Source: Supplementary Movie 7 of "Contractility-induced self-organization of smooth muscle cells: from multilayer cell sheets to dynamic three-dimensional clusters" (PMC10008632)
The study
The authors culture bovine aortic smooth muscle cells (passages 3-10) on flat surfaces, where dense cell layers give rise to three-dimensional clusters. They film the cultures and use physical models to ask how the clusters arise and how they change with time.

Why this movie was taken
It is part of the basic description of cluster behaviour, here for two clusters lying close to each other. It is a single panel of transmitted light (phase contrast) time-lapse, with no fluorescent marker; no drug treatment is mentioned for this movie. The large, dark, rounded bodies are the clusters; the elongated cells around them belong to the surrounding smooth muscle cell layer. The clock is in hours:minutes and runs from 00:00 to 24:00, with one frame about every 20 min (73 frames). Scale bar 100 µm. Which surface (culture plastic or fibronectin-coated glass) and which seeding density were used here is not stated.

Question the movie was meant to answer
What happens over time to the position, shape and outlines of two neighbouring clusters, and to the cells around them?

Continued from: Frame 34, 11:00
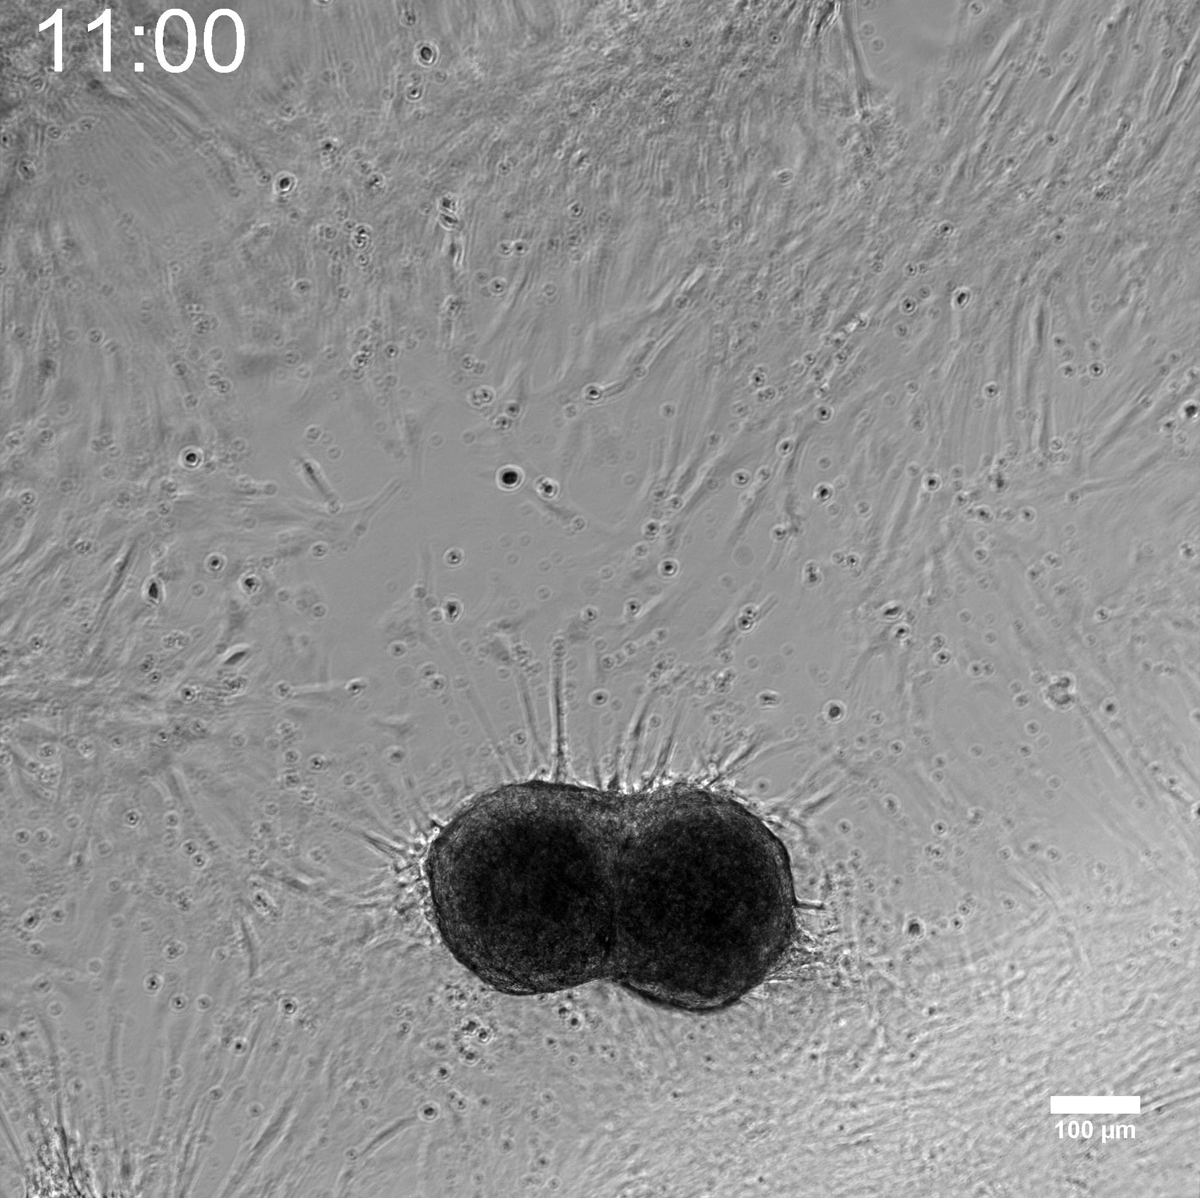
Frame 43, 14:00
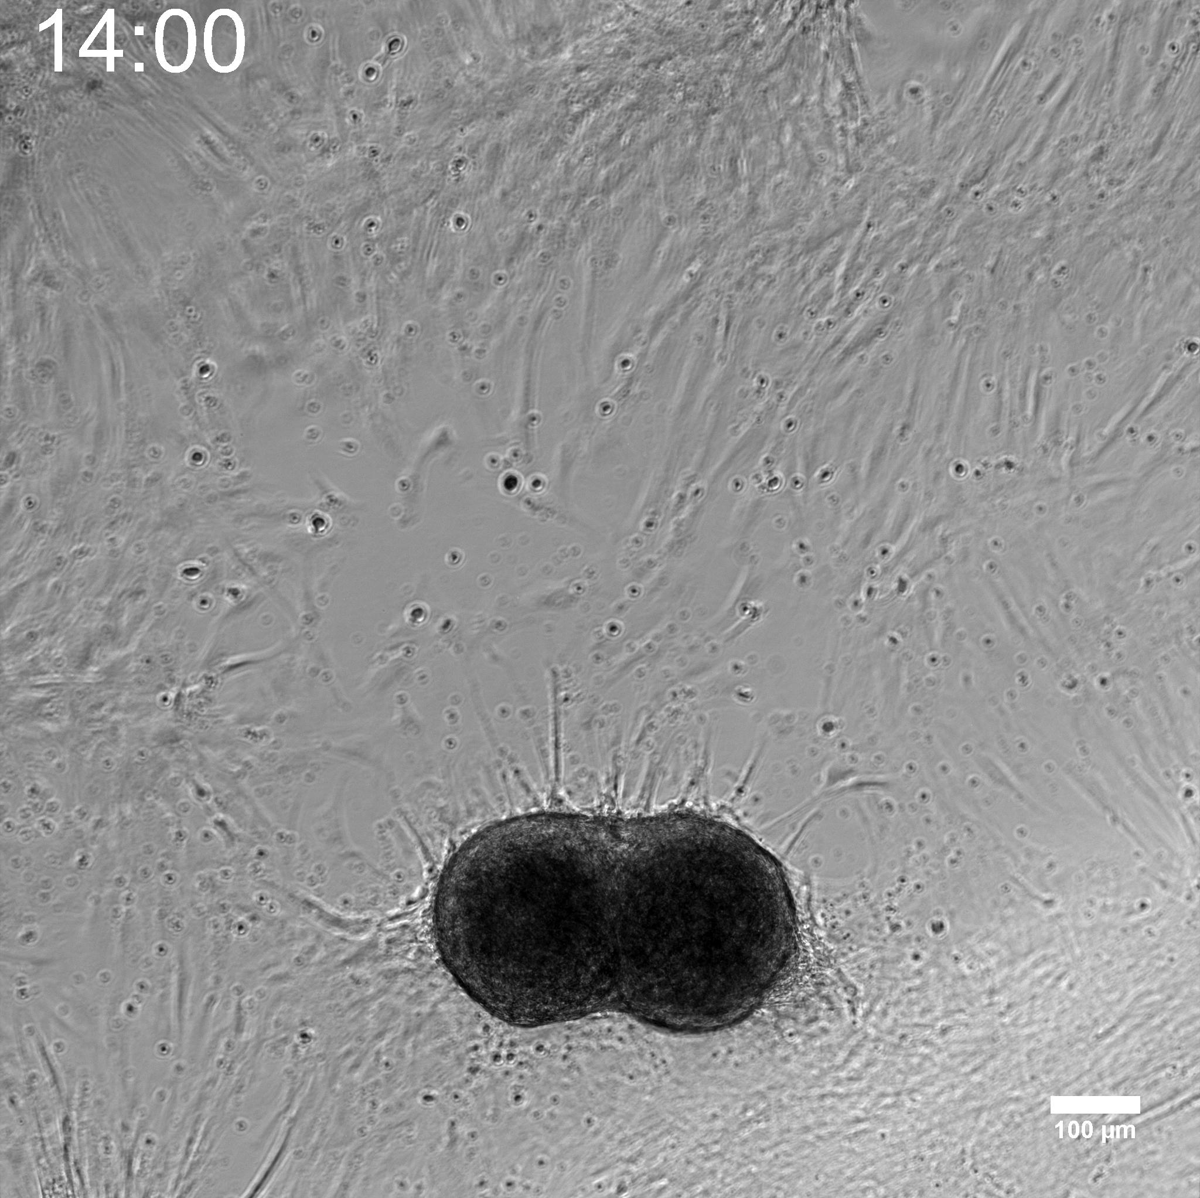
The pair is still creeping toward its former anchor side, while its fusion has almost stalled. The ovoid cluster moves about 35 µm and its partner 25-30 µm, a little over half the previous interval's travel, and the difference turns the pair a few degrees further. The motion is fairly even, with no sudden release, so sustained contraction against slowly yielding adhesions is more likely than recoil.

The freed-rim processes resist but do not lock the pair in place. The longest strand stays about 150 µm long while its tip shifts toward the cluster, so its attachment probably slips or its cell partly retracts. Neighbouring processes thicken, split and thin. On the ovoid cluster's outer flank, fine processes gather into thicker bundles reaching the layer, and a branched cell spreads from its partner's shoulder, so new links are probably replacing lost ones.

The freed-side notch is now almost level, but the opposite cleft, overall length and two dark cores barely change. Dense, cohesive interiors probably resist further rounding.

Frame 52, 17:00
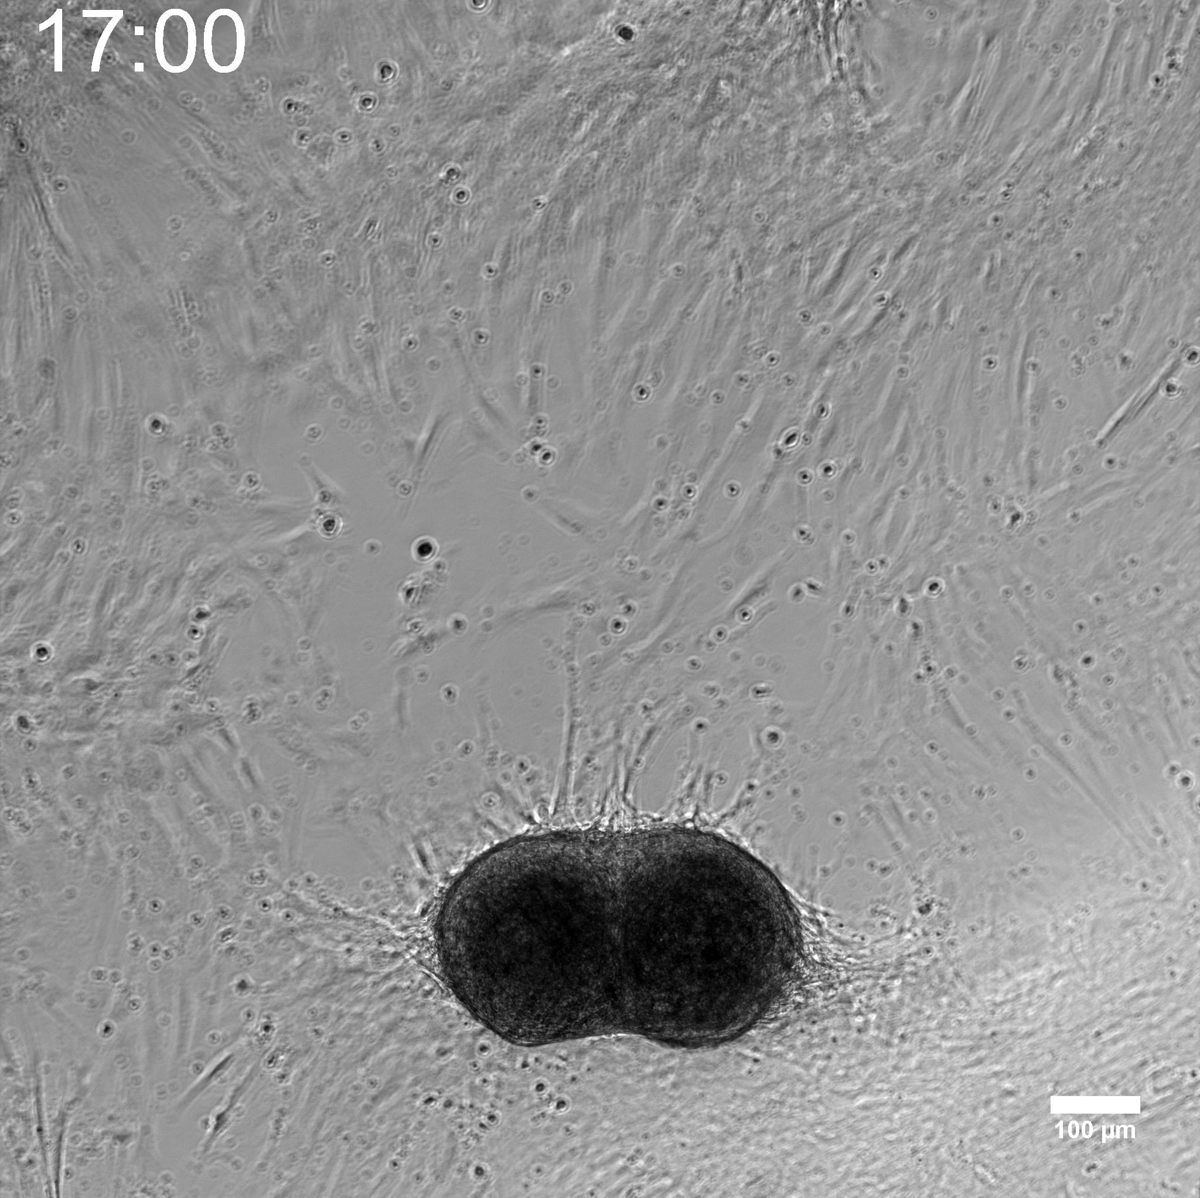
The pair is now held more evenly, and its motion is fading. Both clusters creep only about 15-20 µm further toward the former anchor side, roughly half the previous interval's travel, with almost no turning.

New anchorage is probably part of the reason. The branched cell on the rounder cluster's shoulder is lost between 15:00 and 15:20, leaving rounded cells or fragments near its path. The pair does not recoil, so the cell probably bore little load. Beyond it, the rounder cluster's flank mesh draws out into longer, straighter bundles toward the layer, opposite those on the ovoid cluster. On the freed rim, the longest strand lengthens to nearly 200 µm as its faint tip advances again, and neighbouring processes gather into bundles.

Surface fusion continues slightly: the freed-side notch is practically gone and the opposite cleft a little shallower. Yet overall length stays near 400 µm and a pale boundary still divides the cores. Besides slow internal rearrangement, opposing pull from the flank bundles might also hinder rounding.

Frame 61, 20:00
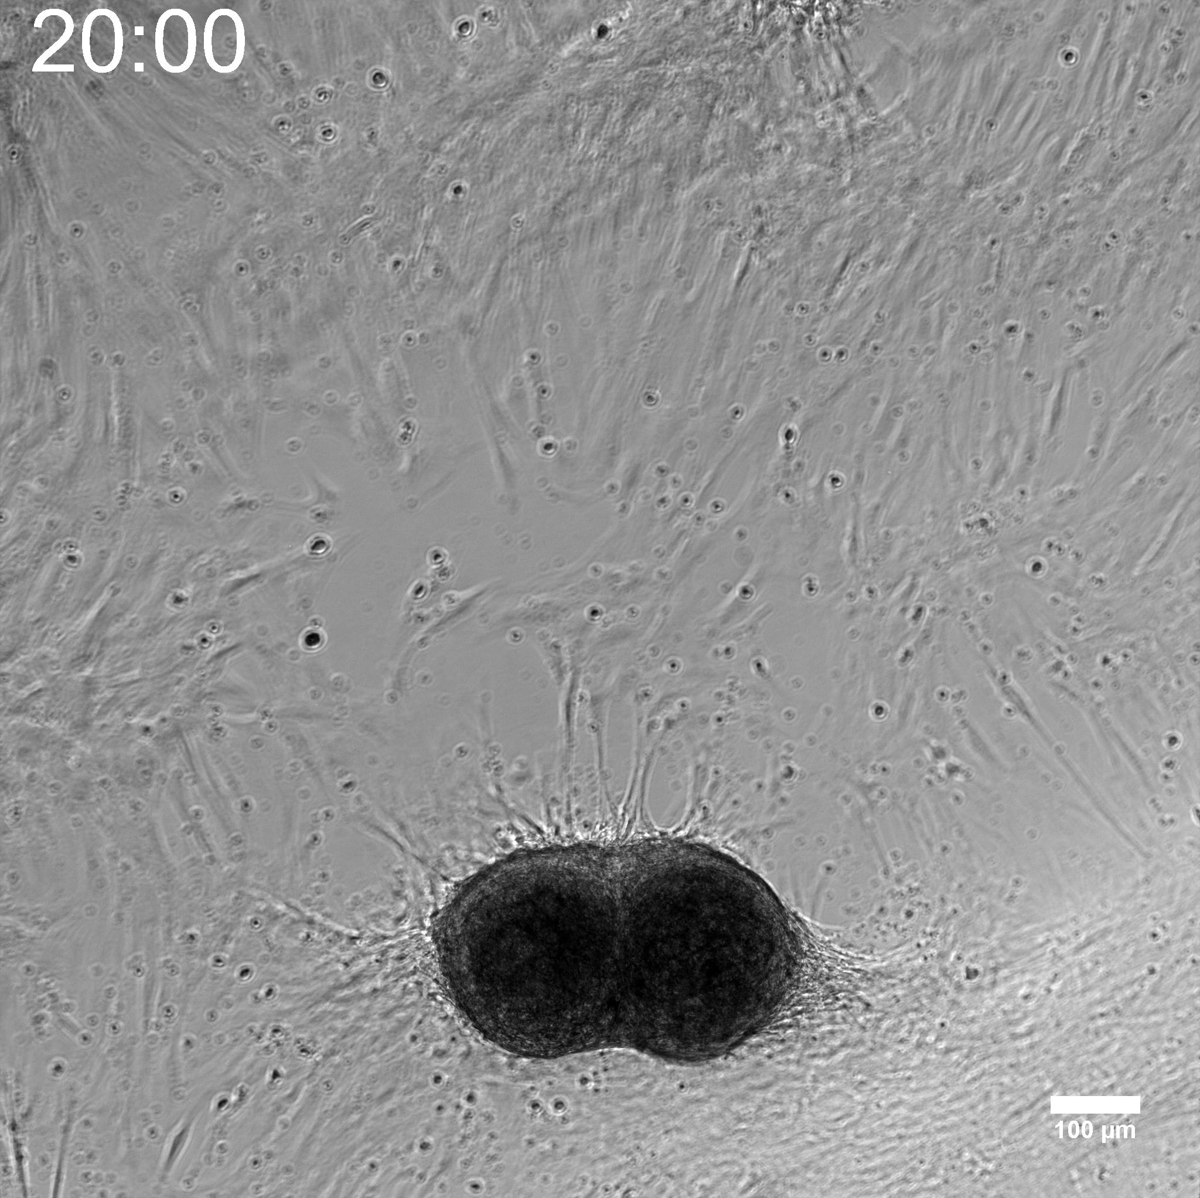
The pair creeps only about 15 µm further toward the former anchor side, with no clear turning, but near mechanical balance gives way to a faster phase at the end. Until 19:20 it moves only about 3-4 µm per hour; from 19:20 to 20:00 it runs at nearly three times that pace. The surrounding tissue does not shift with it, so resistance to the pull has probably dropped.

The freed rim is reorganizing at the same time. Around 19:20-19:40 many short processes near the notch give way to fewer, straighter ones, including a stout bundle, so lost attachments there could have released some braking load. The longest strand thickens along its shaft around 18:00-19:20, and its tip broadens among spindle cells of the layer, so it may be gaining a link there; by 20:00, however, its base at the rim has thinned. Another process lengthens from the ovoid cluster's shoulder, while the rounder cluster's flank mesh draws into a tapered corner, consistent with tension.

Fusion does not advance measurably. Overall length stays near 400 µm, the opposite cleft and pale boundary persist, and the nearly level freed-side notch dips slightly again, so surface rounding remains incomplete, perhaps held back by outward pull or stiff interiors.

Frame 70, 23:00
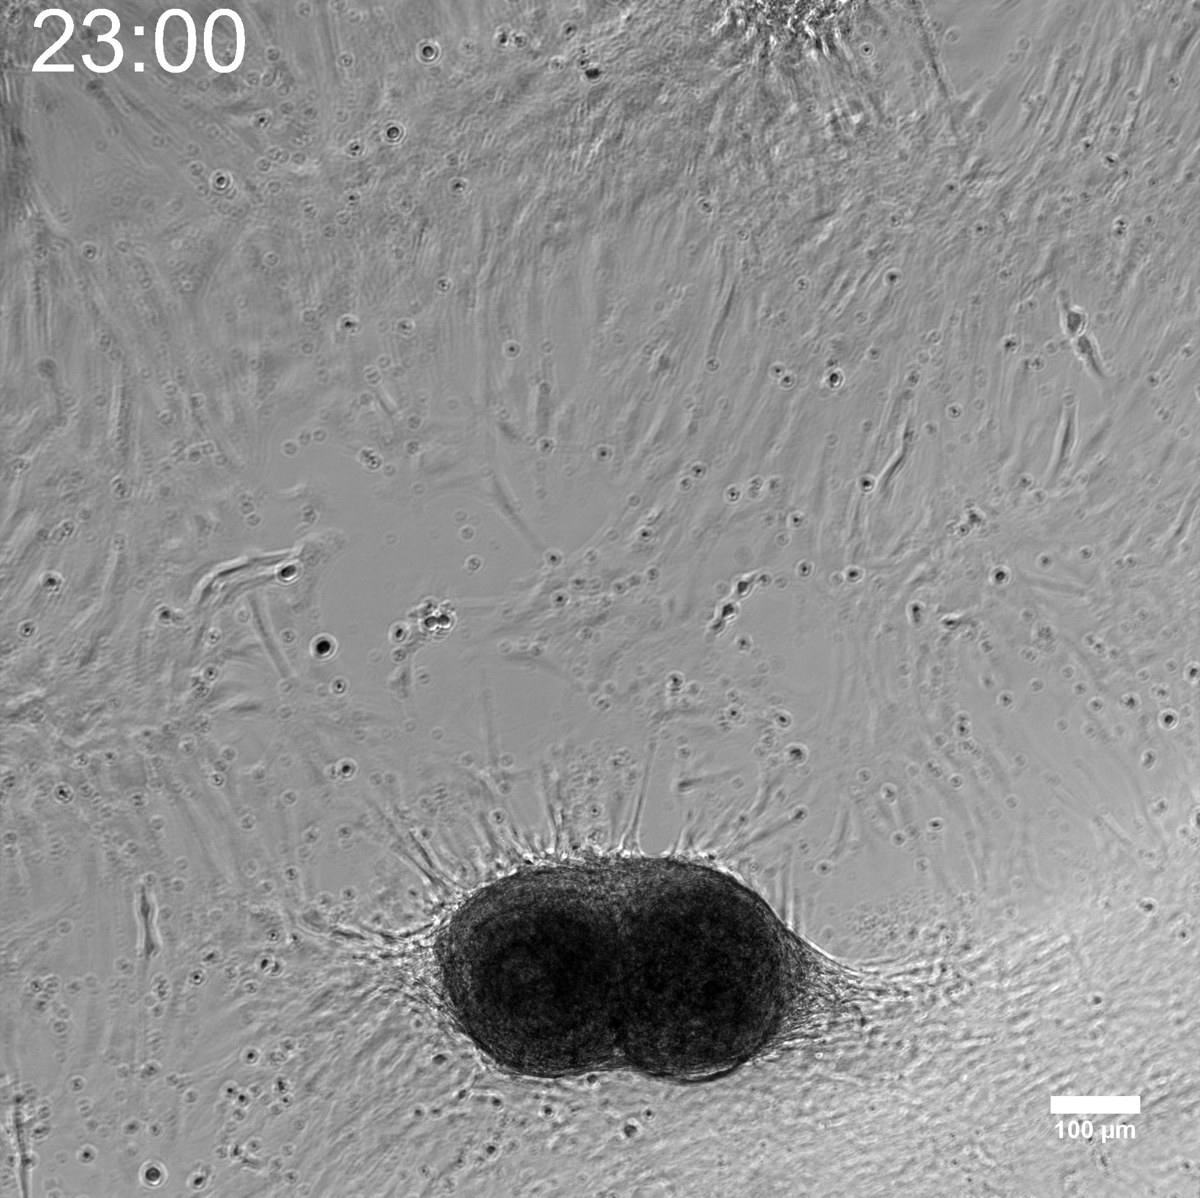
The pair speeds up briefly as it loses grip on its freed side, then returns to a slow creep. Of about 20 µm toward the former anchor side, some 12 µm falls before 21:00; afterwards it moves about 5 µm per hour, without turning.

The longest freed-rim strand loses its span to the cluster between 20:00 and 20:20. Its broad outer part remains among the layer's spindle cells and only a faint trace leads back to the rim, so it probably let go of the cluster rather than of the layer. The pair takes its largest single step, about 5-6 µm, in the same frame; the strand may have borne some load, although the speed-up had already begun. A thinner neighbour with a knobbed tip lasts longer, shrinks to a short spike by 21:20 and is gone by 21:40 without a jump. The stout bundle near the notch thins but still spans well over 100 µm.

The rounder cluster's tapered corner draws further out, consistent with sustained pull along the pair's long axis. The freed-side notch levels again, but the opposite cleft and near-400 µm length remain.

In and beside the bare zone, two elongated cells become compact by 22:40, one fully round, and by 23:00 each is a pair of joined bodies: very probably cell division.

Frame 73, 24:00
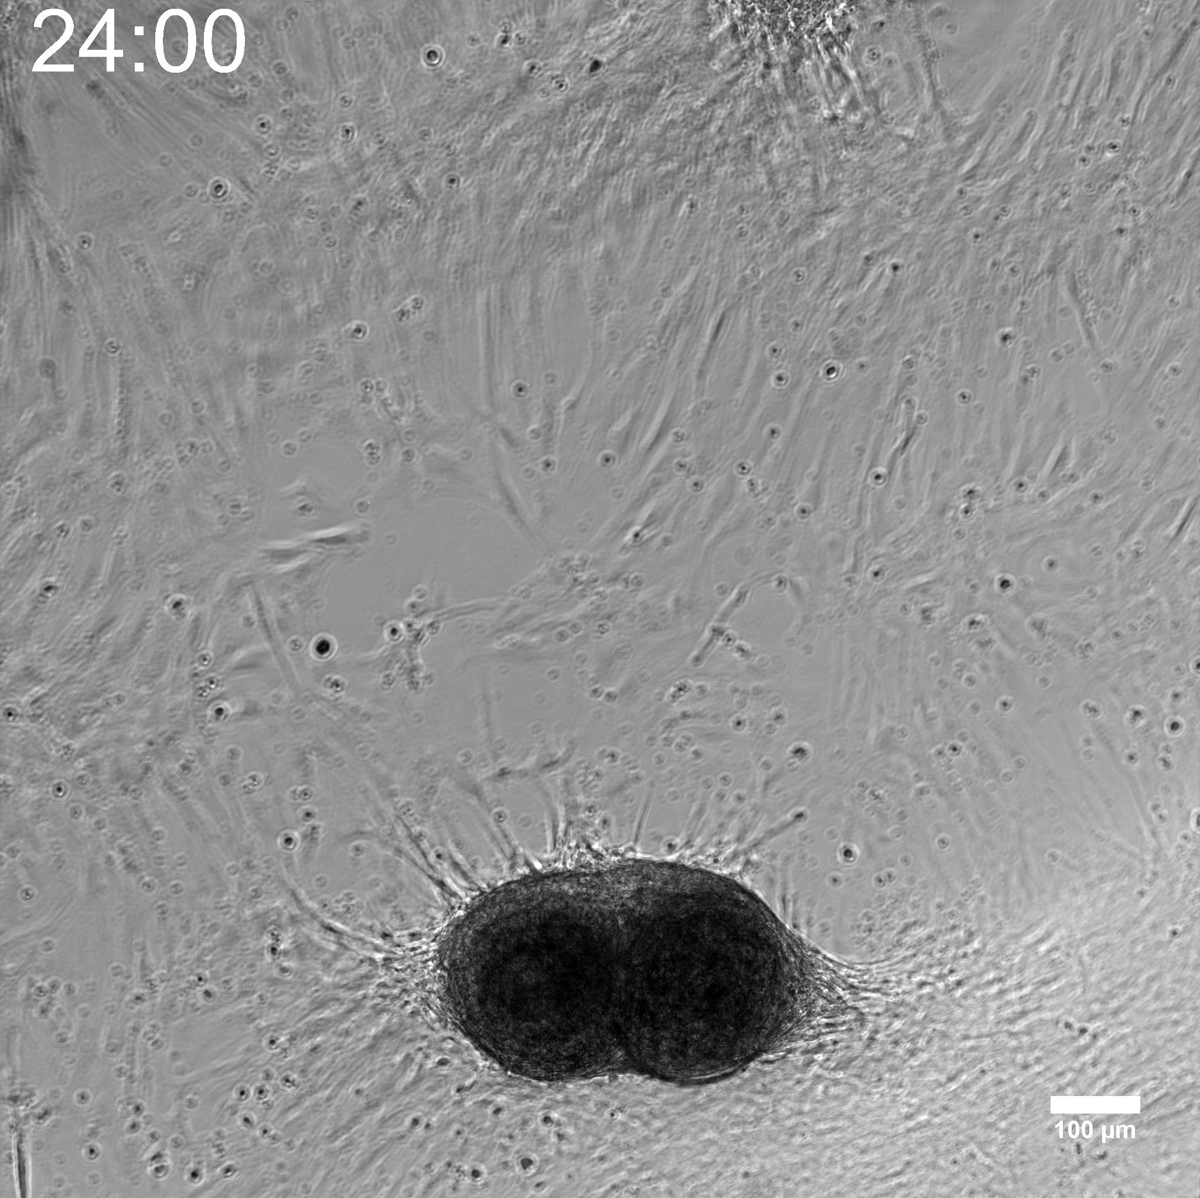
The pair ends the day still creeping at about 5 µm per hour, much as in the preceding two hours, so its contraction and its outward anchors are close to balance but not at rest. The stout bundle near the notch loses much of its length between 23:20 and 23:40. Bright, rounded cells or blebs collect at its base, suggesting partial retraction or detachment. With no recoil, it was probably bearing little load.

Turnover continues: a curved process on the ovoid cluster's outer flank reaches further into the layer, while the rounder cluster's tapered corner persists. In and beside the bare zone, the two paired cells spread again. One pair flattens into irregular patches that move apart, and the other becomes a long, thin chain of bodies. This is what daughter cells do as they leave mitosis and re-adhere, so division is the likely explanation, although no nuclei are marked. Such cells may help to re-cover the exposed substrate.

Fusion remains incomplete after 24 h. Shared tissue levels the freed side and the opposite cleft is shallow, yet two dark cores and a near-400 µm length persist. Adhesion and contraction joined the clusters and uneven anchorage moved them; rounding into one sphere is evidently much slower.

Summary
Cultured aortic smooth muscle cells pull on each other and on their substrate, so the clusters act as cohesive, contractile masses tethered to the layer by stretched cells. The ovoid cluster first moved toward its rounder neighbour, and the gap became contact by about 01:20. By 02:40 most anchors behind the ovoid cluster had lost their span, probably broken or detached. Both clusters then recoiled as a coupled unit toward the side that still held, fast at first and slower by 05:00. Travel continued for hours, probably through sustained contraction against yielding adhesions. By 24:00 the ovoid cluster had moved about 400 µm and its partner about 270 µm, turning the pair roughly 25-30°. A third cluster withdrew the opposite way and left the field by about 08:00.

Meanwhile shared surface tissue filled the freed-side notch, with a bridge by 06:40 and a nearly level outline by 14:00. Centre spacing fell from about 260 to 180-190 µm, mostly before 08:00. New processes gripped, slipped and were lost. The motion faded to about 3-4 µm per hour by 17:00-19:20, rose to about 11 µm per hour until 21:00, and ended near 5 µm per hour.

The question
The two clusters come together, travel and turn as one body, and partly coalesce. They end as a single elongated mass about 400 µm long, with a shallow cleft, two dark cores and a faint boundary. Around them, anchoring cells stretch, lose their hold and are replaced, while cells, some very probably dividing, begin to re-cover the bare zone.

The movie answers clearly for position and outline: see 00:00-01:20 for contact, 02:20-03:00 for anchor failure, 06:40-14:00 for surface joining and 17:00-24:00 for slow creep with one brief speed-up. It answers only partly for fusion, because transmitted light cannot show whether interior cells mix, and for cause, because no force was measured or perturbed. It follows one pair.

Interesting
1. Surface joining outpaces rounding. After about 08:00 the centres approach only slowly, and from 14:00 the length stays near 410 µm. Opposing flank bundles probably hold the pair out. The paper's Movie 9 opens on what appears to be the same pair, in matching surroundings. It shortens slowly while still tethered; when the anchors on the ovoid cluster's outer flank fail, at about 11:00-13:40 on that clock, its length falls from about 370 to 300 µm and its outline becomes nearly round. Stiff interiors may slow rounding but did not prevent it. In other work, mesenchymal spheroids also fused more slowly than a simple liquid-drop picture predicts (PMC7387529). I am fairly confident that anchorage matters, less so about how, because one spontaneous failure is not a controlled test. Cutting the flank bundles, and differently labelled clusters, would test release and mixing.

2. The pair keeps moving long after the early recoil slows. Most late strands vanish without a jump, but its late speed-up at 19:20-21:00 coincides with loss of short processes near the notch and of the longest freed-rim strand. Active pull from the layer probably drives the motion, with freed-side attachments as a weak brake. I am moderately sure. Traction force microscopy, laser cutting of single strands and acute myosin inhibition could separate active pull from slow relaxation.

3. A dense, bright mass with radiating cells becomes prominent at the field edge beyond the bare zone by 20:00-24:00, where earlier frames show mainly strands. It could be a new cluster forming or an existing one moving in. I am unsure, because most of it lies outside the field. Wider-field imaging with labelled nuclei would decide.

